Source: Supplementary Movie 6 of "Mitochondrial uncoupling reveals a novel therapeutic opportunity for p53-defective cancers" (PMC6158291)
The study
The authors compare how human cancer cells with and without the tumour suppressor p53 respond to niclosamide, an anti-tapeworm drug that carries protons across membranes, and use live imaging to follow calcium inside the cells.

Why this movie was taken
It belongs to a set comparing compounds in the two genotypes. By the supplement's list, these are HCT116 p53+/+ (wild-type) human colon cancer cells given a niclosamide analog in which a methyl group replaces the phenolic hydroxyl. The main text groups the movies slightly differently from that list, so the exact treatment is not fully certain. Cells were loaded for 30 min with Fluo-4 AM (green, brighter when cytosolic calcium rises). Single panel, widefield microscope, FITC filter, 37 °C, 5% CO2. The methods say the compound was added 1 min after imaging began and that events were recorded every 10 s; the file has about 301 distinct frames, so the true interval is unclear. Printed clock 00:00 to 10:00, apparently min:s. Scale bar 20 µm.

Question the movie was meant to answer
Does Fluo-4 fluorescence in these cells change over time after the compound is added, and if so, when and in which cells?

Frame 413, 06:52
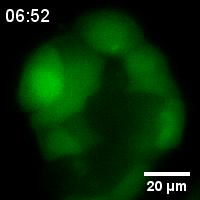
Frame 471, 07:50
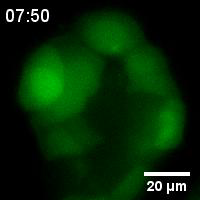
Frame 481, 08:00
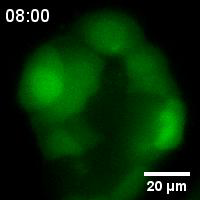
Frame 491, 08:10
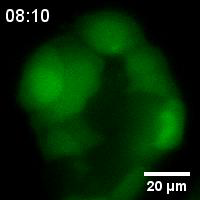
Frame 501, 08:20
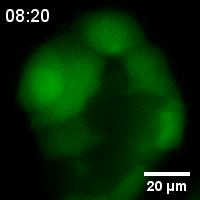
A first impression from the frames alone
One part of a single cell repeatedly fires calcium pulses while the rest of that cell barely joins in. Seen: the neighbour's Fluo-4 signal pulses in the same lower region at about 06:52, 07:02, 09:00 and 09:26. At 09:24-09:26 a sharply bounded diagonal band is brighter than the upper part, and it has faded by 09:32. A small bright patch reappears there at 10:00. Known: calcium diffuses slowly in cytosol because buffers bind it, so brief release or entry can stay local, but most epithelial transients fill the whole cell within seconds. Inference: this region may hold clustered IP3 receptors, ER-plasma membrane contacts or mechanosensitive channels facing the island's margin. It could also be a separate thin cell squeezed under the bright one, in which case the event is not subcellular at all. The notes assume one cell, and the widefield image cannot decide.

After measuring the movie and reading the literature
Calcium pulses strongest in one edge lobe
In one island of human colon cancer cells, seven brief calcium pulses were each about two to three times larger in a lobe at the island's edge than in the region joined to it, but only two clearly began in the lobe and it is not settled whether the two regions are one cell.

What cannot be decided comes first. No membrane or nuclear stain, blocker or fast recording exists here, so neither the number of cells nor the mechanism can be settled. The one test of origin that could be run gave a mixed answer.

What is seen: a lobe at the island's margin, beside the brightest cell, pulses seven times between 372 and 564 s, far above noise. It does so independently of both touching cells (r about 0), so glow and flicker are excluded. In 7 of 7 pulses the lobe change exceeds that of the adjoining upper region, which reaches 29-47% of it in absolute brightness and about one fifth to one quarter in relative brightness for the four pulses measured. The upper region also rises in 7 of 7, so it does more than 'barely join in'.

Where do pulses begin? At 412 s the answer is clear: the outer 8 um, then the band, then the upper region over four seconds. Across all seven, the lobe leads in two, the upper region in one, and four cannot be ordered at 2 s sampling. Two further events, at 506 and 516 s, are not lobe-led. Average lags lean towards the lobe, but the tip-to-upper interval includes zero. A fixed start site is not shown.

One cell or two? Correlation along the path never drops below 0.86, while three visible borders in the same movie drop to 0.42-0.48. Yet amplitude falls in a step at 20-23 um, where resting brightness has a faint notch, and the varying order suits two coupled cells. I put one cell at 50% and two coupled cells at 42%.

Other movies: 0 of 5 opened gave an equally clear case, but this is weak. Some tip/body pairs in DMSO and analog movies were just as asynchronous, although several were poorly placed. DMSO cells also show transients, so the compound cannot be blamed.

The paper does not report the event. Fig. 5, Supplementary Fig. 5 and all three supplements were examined; they give averages, and the text says the analog caused no significant change. The nearest result opened is salivary acinar cells, whose repeated transients stay largely in the apical region. Fading waves are also known. What is left as new is one possible example in one HCT116 island, with an unresolved border. The reader's channel-cluster idea is untested.

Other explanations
1. Two tightly coupled cells, lobe plus band (0-22 um) and upper part (about 42%). For: two amplitude plateaus, 5.5 and 2.7, with a step at 20-23 um and a resting-brightness notch there; variable order, as two coupled oscillators would show, and a 506 s event not led by the lobe. Against: no loss of correlation at the step, whereas the three visible borders tested lose it. Not excluded.
2. Optical effects such as thickness or a static overlying cell, as the whole story (about 5%). For: widefield with overlapping cells. Against: absolute dF also falls with distance, the tip is dimmer at rest yet changes more, and the 412 s pulse changes shape in time.
3. Glow, flicker, focus or drift (under 3%). Against: r about 0 with both touching neighbours.
4. A thin cell lying under the bright cell: the active region stops at the bright cell's edge in the correlation map, so it lies beside it and not under most of it.
Compound as cause: untested; DMSO cells also show transients.

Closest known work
Nearest, PMC8352588 (passages opened): salivary acinar cells in live mice give repetitive transients of under 2 s largely confined to the apical region, falling to about 25% at the cell base. Same: repeated pulses larger at one end of a cell, incomplete spread. Differs: nerve-driven, polarised secretory cells and a consistent start site, which is not shown here. Left as new: only a single possible example in a colon cancer island.
PMC4300085 (passages opened): model of abortive and propagating IP3 waves. Differs: model and oocyte literature.
PMC4421034 (passages opened): review of local calcium pulses at the front of migrating cells.
PMC6685976 (passages opened): Piezo1 flickers near adhesions and cell corners; much smaller, TIRF, fibroblasts and neural stem cells.
PMC6946813 (passages opened): spontaneous calcium transients in RKO, Colo320, SW620 and LS174T colorectal lines, cell to cell; no within-cell pattern in the passages read.
PMC7253181, PMC8302619 (abstracts only): immobile IP3 receptor puff sites.

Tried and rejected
My own earlier claim that pulses start in the lobe and spread inward: withdrawn as a general statement after the onset test (2 of 7 lobe first, 1 of 7 upper first, 4 unresolved). Glow, flicker and drift: rejected. Purely synchronous pulse with optical scaling: rejected for the 412 s pulse, which changes shape over 410-414 s, not for every pulse. An uncoupled cell border within the band: not supported; a coupled border at ~22 um remains. Tip/body pairs in other movies: several poorly placed, so inconclusive and not a clean control. NMF separated lobe and upper components but cannot prove separate cells.

